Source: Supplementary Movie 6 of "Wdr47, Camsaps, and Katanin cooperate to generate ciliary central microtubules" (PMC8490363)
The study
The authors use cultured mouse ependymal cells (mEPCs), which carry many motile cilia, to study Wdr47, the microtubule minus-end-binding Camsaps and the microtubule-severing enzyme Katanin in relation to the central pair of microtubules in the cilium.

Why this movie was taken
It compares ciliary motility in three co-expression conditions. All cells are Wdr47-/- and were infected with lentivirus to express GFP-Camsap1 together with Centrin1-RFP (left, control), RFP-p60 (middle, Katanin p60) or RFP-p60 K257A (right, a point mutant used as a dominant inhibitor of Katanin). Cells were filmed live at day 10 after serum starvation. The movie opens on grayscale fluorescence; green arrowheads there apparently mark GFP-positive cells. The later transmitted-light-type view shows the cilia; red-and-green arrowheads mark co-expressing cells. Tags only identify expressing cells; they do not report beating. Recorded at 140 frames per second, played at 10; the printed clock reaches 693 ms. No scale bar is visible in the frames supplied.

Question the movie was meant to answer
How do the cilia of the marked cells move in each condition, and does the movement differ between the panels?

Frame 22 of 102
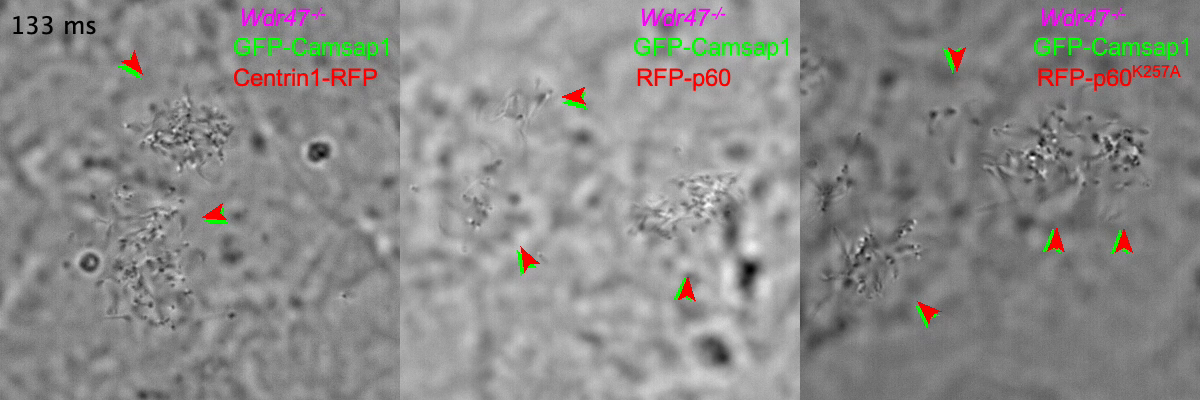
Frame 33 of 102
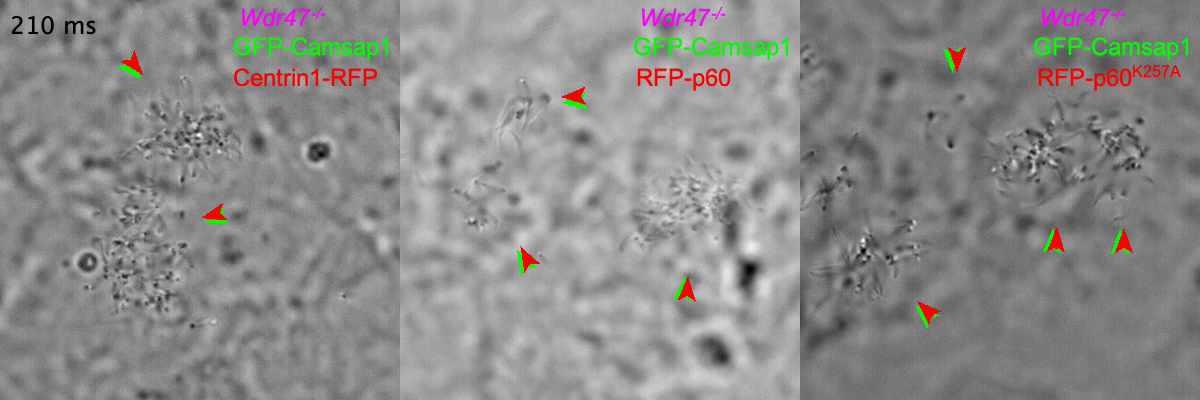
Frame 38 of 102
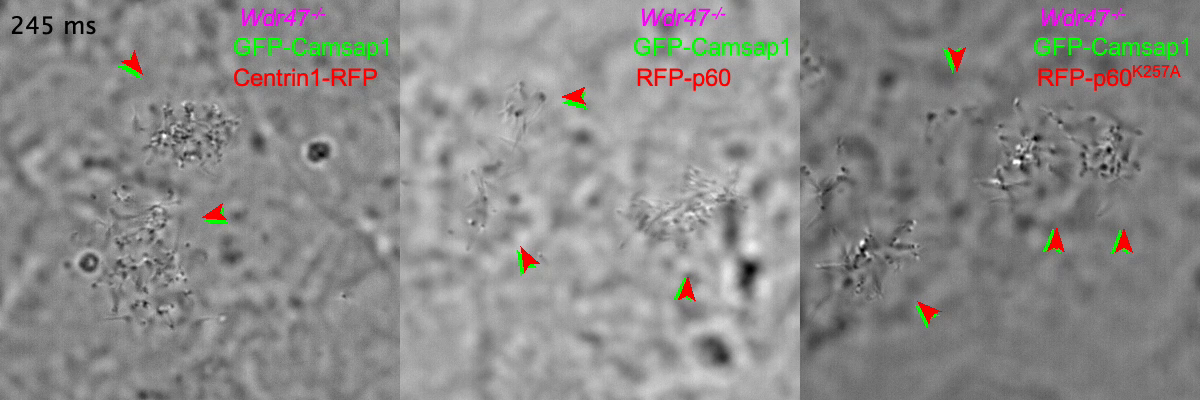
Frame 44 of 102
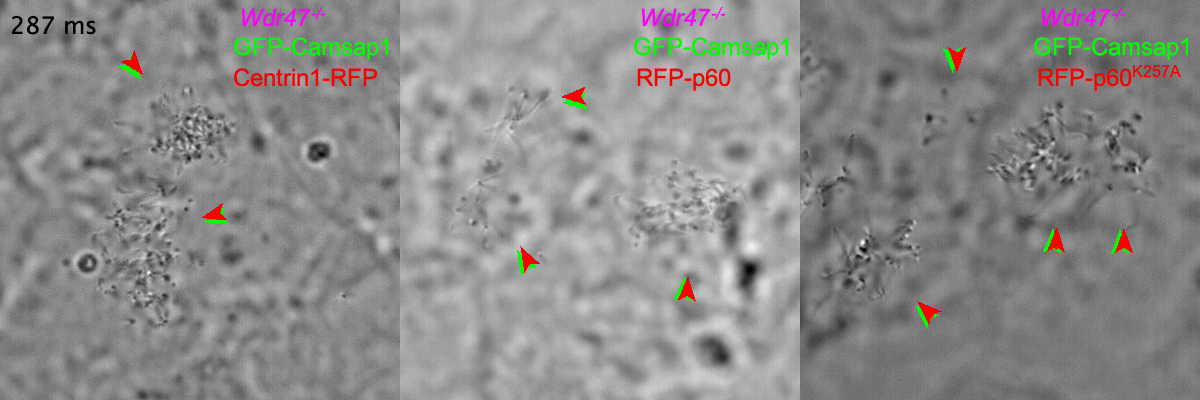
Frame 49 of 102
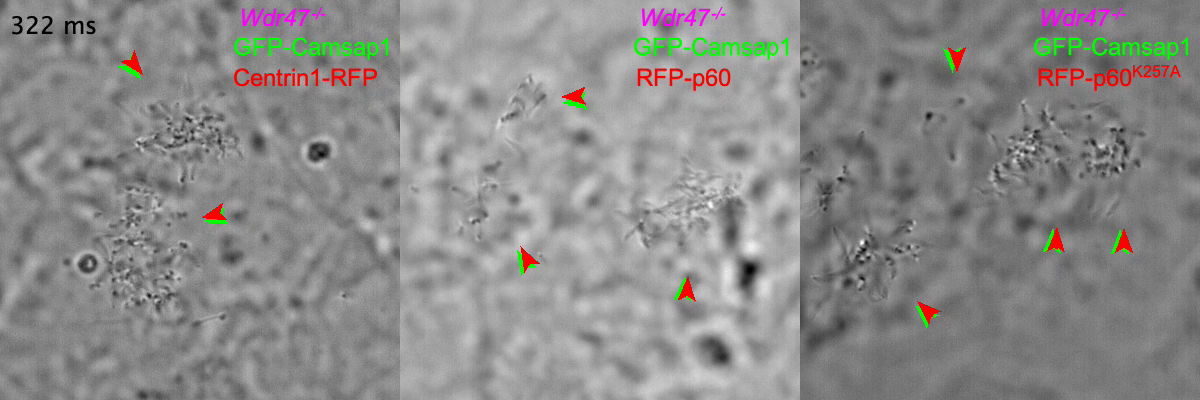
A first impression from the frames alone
The looping p60 cilium has a fast stroke and a slow return, so it may not be a central-pair-less rotator. Seen: the tip is at its outer end at 126-133 ms and at its lower far end by 147 ms. The same crossing recurs at 329 to 343 ms and at 427 to 441 ms, so it takes about 14 ms or less. The way back is much slower: near the far end at 441-448 ms, part-way at 469 ms, and at the outer end only by about 504-511 ms. Lap time is about 100 ms. Established: a normal multiciliary stroke can have a quick effective phase and a slower recovery that swings to one side, which gives an open tip loop without loss of the central pair. Inference: my notes treated this loop as an exception to the p60 panel, like the K257A rotation. Its speed profile instead suggests a directional three-dimensional beat. By contrast, the lower tip of the uppermost K257A cell takes about 42 ms out and 50 ms back. If so, loop shape alone misclassifies cilia, and speed around the loop is a better score.

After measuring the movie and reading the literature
The "fast-stroke" cilium mixes two neighbouring cilia
Frame-by-frame tracking of one cell shows that the supposed quick stroke and slow return of a single looping cilium was largely pieced together from two neighbours, and that the clearest of them circles at fairly even speed; the paper already counts such rotating or mixed cells in this condition.

Two things cannot be settled from this movie: whether these cilia have a central pair, and which end of cilium L's shaft is its tip during its quick sweep. My conclusions concern 1 of 3 marked p60 cells.

The first reader saw one looping cilium in the sparse lower p60 tuft with a very fast stroke and slow return, and proposed a directional beat, not rotation without a central pair. Background-subtracted crops of every frame from 19 to 93 show at least two cilia in focus, and a fainter one, at that place.

The clearest, M, was followed from frame 35 to 91. It makes 3.85 clockwise turns, with 0 of 56 steps backward, at 102 ms per lap and a speed CV of 0.28. Its two halves take about 49 and 56 ms, close to what the reader gave for the K257A cilium. Its angular steps are less even (CV 0.46), as an elliptical path would partly give. The named slow return follows M's coordinates.

L lies further left. In 3 of 3 later laps a shaft shortens to an end-on dot. Its upper end moves up to about 13 px per frame while its lower end barely moves. Since the lower end then carries on as the tip of the arc, this may be defocus or tilt, but a stroke up to twice as fast as the return is not excluded. Of the named crossings, 0 of 2 later ones (frames 50-52, 64-66) are made by either tip. The first, frames 21-24, is quick, and counts for the reader, but runs the other way and merges with M. The reader's refutation test, that the ends belong to different cilia, is met for the later laps.

Is the tuft rotatory? 8 of 33 moving tracks pass a loop test, 8 of 8 clockwise, on 4 separate loop centres, against 8 of 193 in the other two p60 cells; shuffling frames gives about 0.05. The count holds for four linking radii. But 25 of 33 tracks do not pass, and the test is weak in dense fields: Wdr47-/- reaches only 0.09, and Movie 5 conditions do not separate. I therefore call the tuft rotatory or mixed, not uniformly rotatory.

The paper allows for this. Fig. 7g reads about 18% rotatory and 30% mixed cells in this condition, and its image omits this tuft. Fig. 5g finds no central microtubules in 47.6% of sections after Camsap1 rescue. That open loops can have fast and slow strokes in 9+2 cilia is published.

Seen: loops, and M's fairly even rotation. Untested: cause, central pair, and L's true speed. The described profile is largely a composite, and the directional-beat reading is not supported.

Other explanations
R1: L is a directional three-dimensional beat (about 12%). For: the sweep in 3 of 3 laps and the quick f21-24 pass; tracheal cilia have fast and slow strokes. Against: the lower end of the swept shaft, not the upper, continues as the tip of the arc; a neighbour overlaps it; the f21-24 pass runs opposite to later laps; rat ependymal cilia deviate only about 12 degrees per stroke.

R2: L is a tilted rotator whose near side is foreshortened, or its shaft merely leaves focus. This is part of the main explanation and cannot be separated from an identity swap here. For: the end-on dot after each sweep; one Wdr47-/- ring at (1056,278) has a max/min speed ratio of 2.8 and K257A tips 2.5-3.1, so uneven speed occurs in rotators. Against: focal depth was not measured.

R3: M and its neighbours beat in open loops with a normal central pair (about 5%). For: Tetrahymena 9+2 tips loop. Against: M's halves are near equal in time, like K257A.

R4: codec, drift or dropped-frame artefact (about 3%). Against: smooth M path and stable static spots.

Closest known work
Nearest: PMC8490363 (source, opened in passages and figures). Same: it counts rotatory and mixed cells in exactly this condition. Differs: no trace of this tuft and no speed around the loop. What is left as new is only an unproved possible asymmetry of one cilium, L.

PMC7147805 (opened in passages): Rsph4a-null tracheal cilia rotate clockwise; ependymal cilia move irregularly, including rotation. Same loop sense; different gene, no speed profile in passages read.

PMC6197291 (opened in passages): isolated tracheal cilia have a fast effective and slow recovery stroke at different heights. Supports the reader's premise; different tissue, demembranated.

PMC12517402 (opened in passages): Tetrahymena 9+2 tips loop semicircularly with fast and slow strokes, so an open loop need not mean central-pair loss. Different organism.

PMC3555703 (opened in passages): rat ependymal cilia beat nearly planar, about 12 degrees off per stroke.

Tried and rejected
- Chord and angular kymographs: M continuous; L too crowded to give a tip speed.
- Auto-track of M jumped to L at f62, showing how easily identities swap.
- Loose linker: erratic in dense tufts, no separation of conditions; replaced by the strict one.
- Strict linker in Movie 5 and in dense Movie 1 and Movie 6 fields: near the shuffled null, so not used as proof there.
- Speed CV as a classifier: the wild-type loop tracks (CV 0.51) are likely linking errors, so no threshold is claimed.
- Shaft-end segmentation of L: gave both ends but could not decide which is the tip.
- Not run: blind re-annotation by a second person; EM or Hydin of the same cell (impossible from the movie).

